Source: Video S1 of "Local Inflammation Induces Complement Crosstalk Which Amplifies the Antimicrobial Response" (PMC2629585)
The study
The authors mix bacteria with human serum from healthy volunteers or from patients with infection. They compare a "normal" condition (pH 7.4, 2.5 mM calcium) with an "infection-inflammation" condition (pH 6.5, 2 mM calcium, patient serum with raised C-reactive protein), and ask how serum proteins, including complement, act on the bacteria.

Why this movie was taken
It is the patient-serum sample in a set of live recordings; the others use healthy serum, heat-inactivated patient serum, buffers without serum, or Staphylococcus aureus. Here Pseudomonas aeruginosa PAO1 carrying a GFP plasmid (pDSK-GFP; green, made by the bacteria themselves) is mixed with 10% patient serum in MES-buffered saline, pH 6.5, 2 mM calcium. A 3 µl drop is viewed by fluorescence microscopy (63×1.6). Single panel. Images were taken every 15 s for 30 min; the file has 120 frames, about 60 distinct, and no printed clock. Scale bar 20 µm.

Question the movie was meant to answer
Does the number or brightness of the GFP-expressing bacteria change over 30 min in patient serum under this condition, and if so, how and when?

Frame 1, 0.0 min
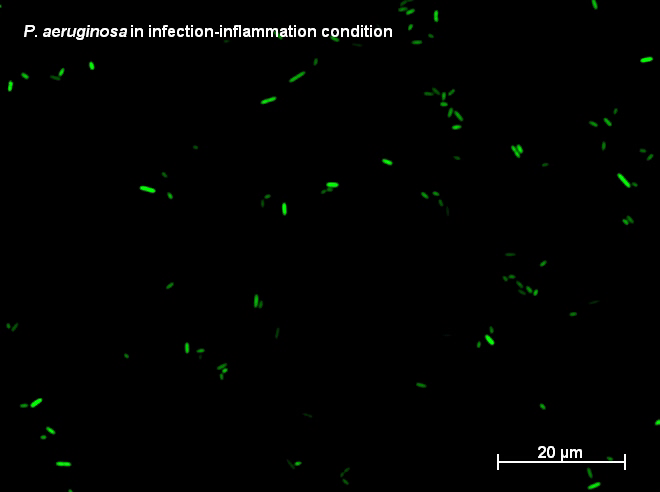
Intact-looking *P. aeruginosa* rods are holding GFP in their cytoplasm at the start of their recorded exposure to patient serum. About 90 cells, mostly 1-2.5 µm long, are filled evenly to sharp edges. Escaped GFP can't be judged, because the display sets everything faint to black and would hide a haze.

As a Gram-negative bacterium, PAO1 has an inner membrane, a thin wall and an LPS-bearing outer membrane. Complement is known to be triggered on such surfaces by antibody, by lectins such as ficolins and MBL, or by C-reactive protein. It deposits C3b and can build C5b-9 pores, while long LPS O-chains can hold those pores away from the membrane. Mild acidity and lower calcium may change how CRP and the lectins bind each other and the bacteria. The experiment asks whether this attack breaches the envelope. GFP is too large to leave an intact cell, so its escape would suggest serious inner-membrane damage. The reverse doesn't hold: in *E. coli*, serum let small dyes through the inner membrane while cytosolic GFP stayed (PMC6376327). Bleaching, acidification of the cytoplasm, which dims many GFPs, or drift out of focus could also lower the signal.

Brightness already varies widely, even between neighbours, probably through differences in plasmid copy number, expression or focal depth; early serum damage cannot be excluded. Many cells sit in loose groups or side-by-side pairs, possibly through recent division or serum-mediated clumping, which one frame cannot distinguish.

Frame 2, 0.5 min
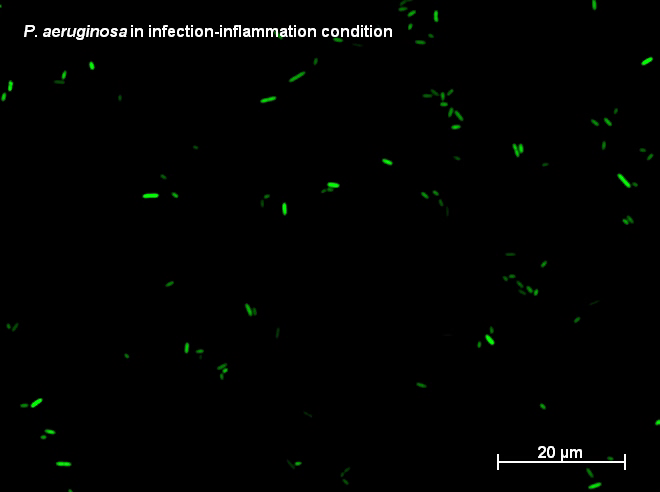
The bacteria are still holding their GFP in the second frame. Nearly every cell can be matched to itself at similar brightness with sharp edges, so none has visibly emptied. This doesn't show that serum is inactive: C3b deposition would be invisible here, and in *E. coli* serum complement needed about 7 min to start opening the outer membrane and 20-60 min to damage the inner one, depending on dose and temperature (PMC6395757).

Most cells stay in place, probably stuck to the glass, while a few turn or shift by 1-2 µm. Free-swimming PAO1 covers tens of micrometres per second, so these small moves fit loosely held cells jostled by Brownian motion or flow better than swimming. One side-by-side pair tilts and moves together, suggesting that its cells are physically joined, either as siblings or by serum proteins. A cell near the left edge has left its place and others appear nearby; with frames this far apart, that is better read as movement than as loss or gain of GFP.

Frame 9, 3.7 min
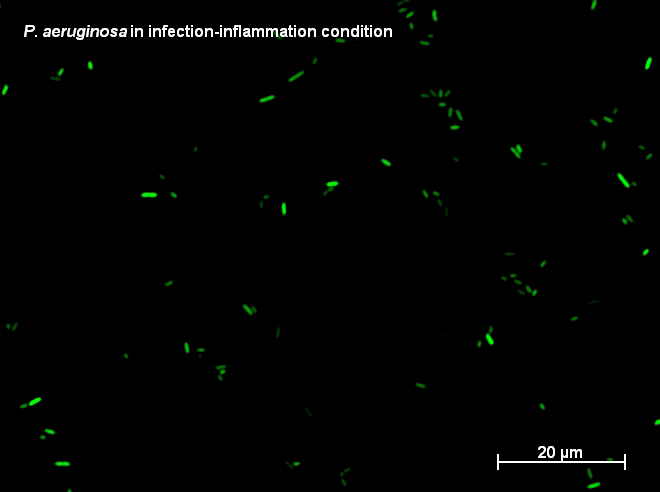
The bacteria are still keeping most of their GFP almost four minutes in by the labels. Bright and dim cells alike keep their outlines, and the summed signal is only about 8% below its start, with part of that due to cells moving or leaving. Serum has therefore not emptied cells, but this doesn't certify their membranes: C3b deposition and outer-membrane pores would not release cytoplasmic GFP, and in *E. coli* serum can let small dyes through the inner membrane while GFP stays inside (PMC6376327).

The few changes in number look like traffic. A dim cell seen only at 0.5 min in the upper left is gone by 0.9 min, when a similarly dim one shows briefly about 17 µm away; they could be the same unattached cell or two passing ones. Later a bright rod enters from the right edge.

Several loosely held rods pivot early, then hold their new angle from about 1.8 min, which suggests firmer attachment to the glass, perhaps helped by adsorbed serum proteins. Others, near the left and right edges, keep turning. Side-by-side pairs re-angle but stay together, supporting physical contact without showing what joins them.

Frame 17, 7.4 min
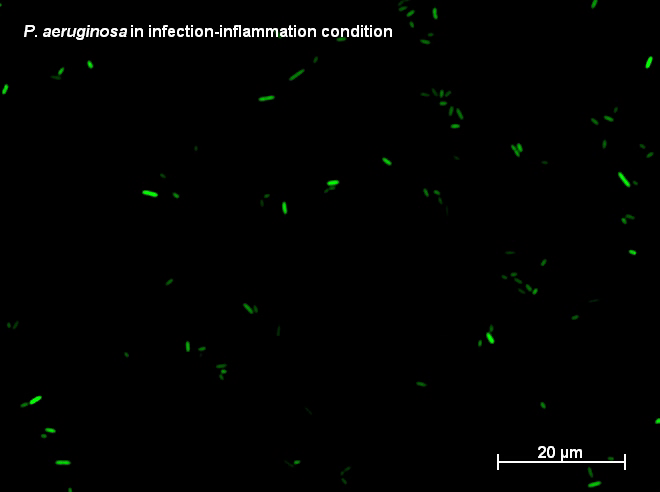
The population is losing GFP signal slowly, but no recognisable cell has abruptly lost its contents. Cells that are not saturated are about 15-20% dimmer at 7.4 min than at 3.7 min, including those in the right-hand clusters, and the faintest are close to the detection limit. The brightest rods have changed little, partly because saturation hides small losses. The fading is gradual and shared among scattered cells, and outlines persist. That fits bleaching, mild cytoplasmic acidification at pH 6.5 or a small focus change as well as early serum damage; sudden inner-membrane rupture should instead empty individual cells at different times.

Attachment is still changing locally. The bright rod near the right edge turns and moves about 2 µm inward by 5.1 min, then settles, and the pair above it re-angles at about 5.5 min without separating. A long rod on the left tilts at about the same time. These brief shifts probably reflect loose contacts giving way and reforming, with no sign of sustained swimming.

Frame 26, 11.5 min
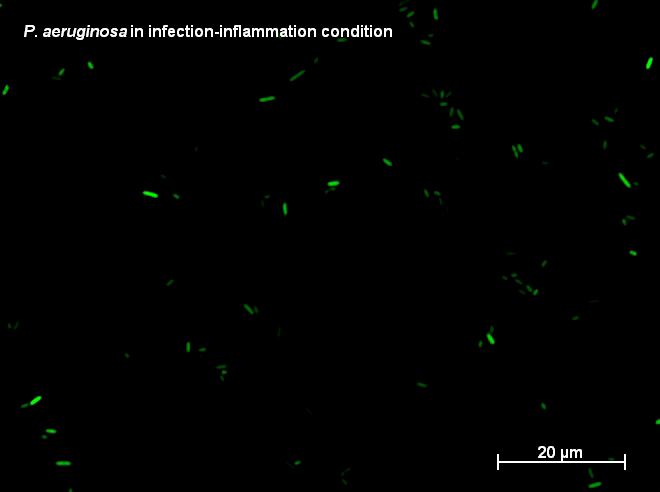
The population is continuing to lose GFP signal slowly, and the decline now reaches bright rods as well as weak ones. Unsaturated cells have fallen to about 60% of their 3.7 min signal, and cells in the right-hand clusters dim in small steps, with no burst or lag. The bright central rod and the long rod near the right edge are down by about a sixth; only the strongest, at lower left and near the upper right edge, look unchanged, and saturation could hide their loss. The faintest, such as the thin cell below the central trio, slip to or below detection, so a lower visible count need not mean that cells have lysed.

Neighbours fade together and keep their outlines, which argues against abrupt inner-membrane rupture in individual cells. Over the same number of frames, bacteria in heat-inactivated serum and in the matching buffer lose 10% or less. Bleaching or acidification alone is therefore a weaker explanation, and slow complement-dependent leakage a stronger one, unless exposure or display contrast differed between recordings.

Nearly all cells now hold position and angle, suggesting firm attachment. In the upper-right close group, neighbouring rods open slightly apart by 9.2 min, then stay put, probably as a loose contact gives way.

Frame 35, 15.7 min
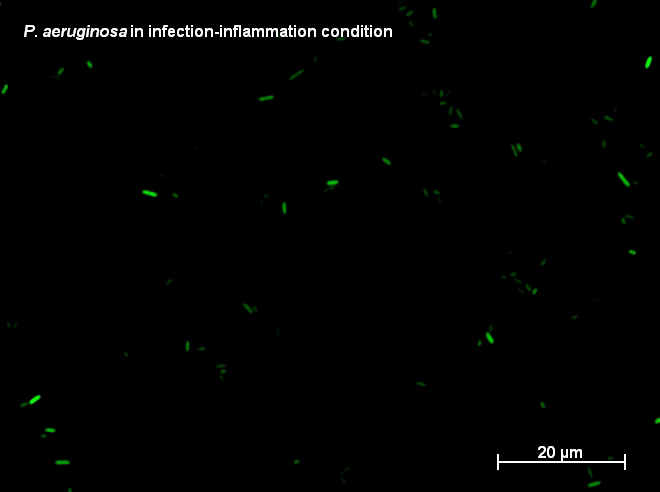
The bacteria are continuing to lose GFP signal slowly and together, with no sudden emptying of individual cells. Weak and moderately bright rods dim a little further in small steps, to about half their 3.7 min signal, and a few of the faintest, such as the thin cell beside the small rod near the bottom centre, drop below detection where they lie. The long rod near the right edge and the bright central rod keep dimming, while the strongest rods still look unchanged, probably because their signal remains saturated.

A decline shared by bright and dim, clustered and isolated cells suggests a cause acting on the whole population. Bleaching and cytoplasmic acidification would do that, and so would complement pores accumulating at a similar pace on many cells. Heat-inactivated serum and matching buffer show almost no fading over the same number of frames, which favours a contribution from active serum if imaging was alike. Cells can also lose viability without releasing GFP.

The bacteria keep their positions and angles, so attachment now appears stable. The tiny common displacement of every cell is stage drift, not motility.

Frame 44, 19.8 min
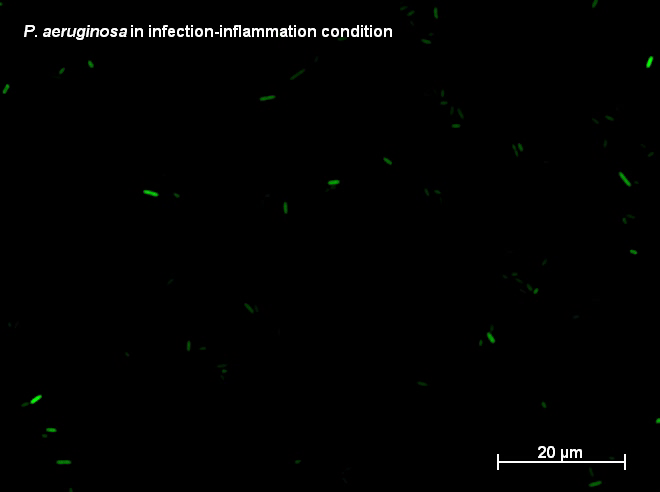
The bacteria continue to lose GFP signal gradually and together. Unsaturated cells fall to roughly 30% of their 3.7 min signal, and the strongest rods just begin to drop below saturation. The bright rod at centre left and the long rod near the right edge are both dimmer than at 15.7 min, while a few of the strongest, such as the one at lower left, still shine. Neighbours in the right-hand clusters keep roughly the same brightness ranking; initially weak cells therefore vanish first. The isolated rod at left of centre and the one to the right of the lower clusters are now barely detectable, having faded in place.

So the falling visible count mostly reflects dim cells crossing the detection limit, here a black level that cuts off faint signal and makes fractional loss look larger than it is. A common process such as bleaching or acidification fits the shape of the decline, but so does slow complement-dependent leakage in many cells; this movie alone can't separate them. Surviving outlines show no obvious swelling or fragmentation, and attachment holds, but neither establishes viability.

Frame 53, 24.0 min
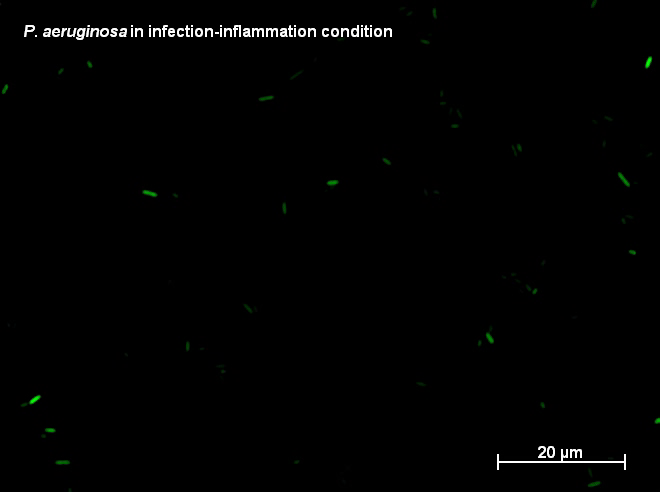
The bacteria are still losing GFP signal gradually, with no burst of cell emptying as late as this. The bright rod at centre left dims in small steps, as do the moderately bright rods around it, while the strongest cells, at lower left and near the upper right edge, remain clearly bright. Weak cells in the right-hand clusters and the isolated rod at left of centre fade where they lie, so the visible count, now about 35, keeps falling mainly through the detection limit.

The faint cells tucked against the bright central rod follow the same course. They have dimmed progressively and are barely visible by now, while their brighter neighbour persists because it began with far more signal. They give no sign of a separate leakage event.

If complement is acting, it hasn't visibly burst cells; slow leakage, and loss of viability without GFP release, remain possible alongside bleaching. Bacteria in heat-inactivated serum and in matching buffer keep about 90% of their signal over the same number of frames, so bleaching alone is unlikely to explain this decline unless imaging or display differed. Attachment is unchanged.

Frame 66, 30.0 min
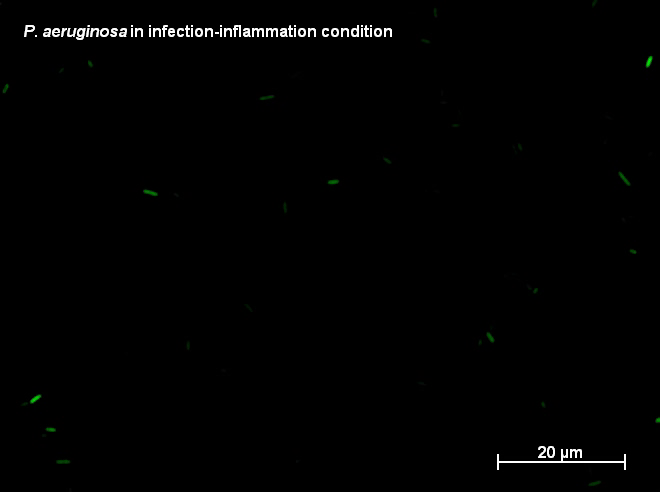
The bacteria go on losing GFP signal steadily, leaving about 25 visible cells of the roughly 90 at the start. Weak rods in the right-hand clusters fade where they lie, several to near invisibility by this frame. The upright central rod is much dimmer, while the strongest rods, at lower left and near the upper right edge, still shine. No cell visibly bursts, swells or detaches.

The movie's answer so far is a gradual, population-wide decline, slight over the first 4 min of labelled time and then steady; the falling count reflects cells crossing the detection limit as well as any true loss of GFP. This is not the end of the recording. The file holds 120 different frames, so at one every 15 s this moment is probably nearer 16 min, and the earlier label times should be roughly halved.

Complement-dependent permeabilization, spread over many cells as C5b-9 pores build up, could give gradual leakage; bleaching and acidification could also dim GFP. Over the same number of frames, cells keep about 70% of their signal in heat-inactivated serum and 77% in the matching buffer, which points to a heat-sensitive serum factor such as complement, provided exposure and display were comparable. Cells that stay bright may have resisted attack or simply begun with more GFP.

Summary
PAO1 cells hold GFP in their cytoplasm, so their signal reports how much fluorescent protein each cell retains and how well it fluoresces. Serum complement can deposit C3b and build C5b-9 pores on Gram-negative envelopes, but GFP should escape only if the inner membrane is seriously damaged; in *E. coli*, serum admitted dyes through the inner membrane without GFP loss (PMC6376327). Neither complement deposition nor viability is visible here.

Times below are the labels', which place frame 66 at 30 min. All 120 frames differ, so at 15 s each the file itself spans 30 min and these times should probably be multiplied by about 0.54.

At 0 min about 90 rods of widely varying brightness were present. Through 3.7 min they kept over 90% of their summed signal, while loosely held cells pivoted, drifted or entered the field. Most positions and angles were stable after about 5.5 min. Unsaturated cells fell to about 85% of their 3.7 min signal by 7.4 min, 60% by 11.5 min, 50% by 15.7 min and 30% by 19.8 min; about 25 cells were visible at 30.0 min (frame 66). Fading then continued to the last frame, where four remained. Cells faded in place, with no visible bursting, swelling or detachment.

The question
Yes: both the brightness and the visible number of GFP-expressing bacteria fall. The loss is slight at first, then steady and population-wide, from about 90 visible cells to about 25 at frame 66 and four at frame 120. Weak cells disappear first because they cross the detection limit where they lie, so the count isn't a direct count of lysed cells.

The controls make active serum a likely contributor. Over the same 66 frames, cells kept about 69% of their signal in heat-inactivated patient serum, 77% in matching buffer, 87% in healthy serum under the normal condition and 84% in its buffer; at the last frame they kept about 50-70% and most were still visible. Bleaching or pH 6.5 alone therefore seems insufficient. The comparison is not clean: only this movie has its background cut to black, which exaggerates fractional loss, some control cells are saturated or move, and equal exposure can't be confirmed. It supports heat-sensitive clearance of GFP signal without proving complement leakage or killing. No movie separates patient serum from condition, because healthy serum was filmed only in the normal one.

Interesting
1. Four rods near saturation at the start end differently: those at lower left and near the upper right edge still shine at the last frame, while the central rod and the long right-edge rod are gone. Once below saturation, all dim at fairly similar rates, so unequal starting GFP is the likelier cause; partial resistance remains possible. The divergence is certain, its cause is not. Unsaturated imaging with propidium iodide and labelled C5b-9 would test it.

2. A long rod at lower left has a faint mid-cell dip in signal at the start, about 10%, yet its halves stay together until it fades. It may be a predivisional cell arrested in nutrient-poor buffer or by serum, but it may also simply not have had time to divide. Confidence is low, from one cell. A membrane dye, with and without serum or nutrients, would help.

3. Loosely held rods stop pivoting early and then stay put. Cells in the matching serum-free buffer keep shifting longer, but those in the normal-condition buffer are nearly still from the start, so stilling doesn't require serum. Serum proteins might still strengthen adhesion, or cells may simply settle. Tracking cells on coated glass with labelled serum proteins would test this.

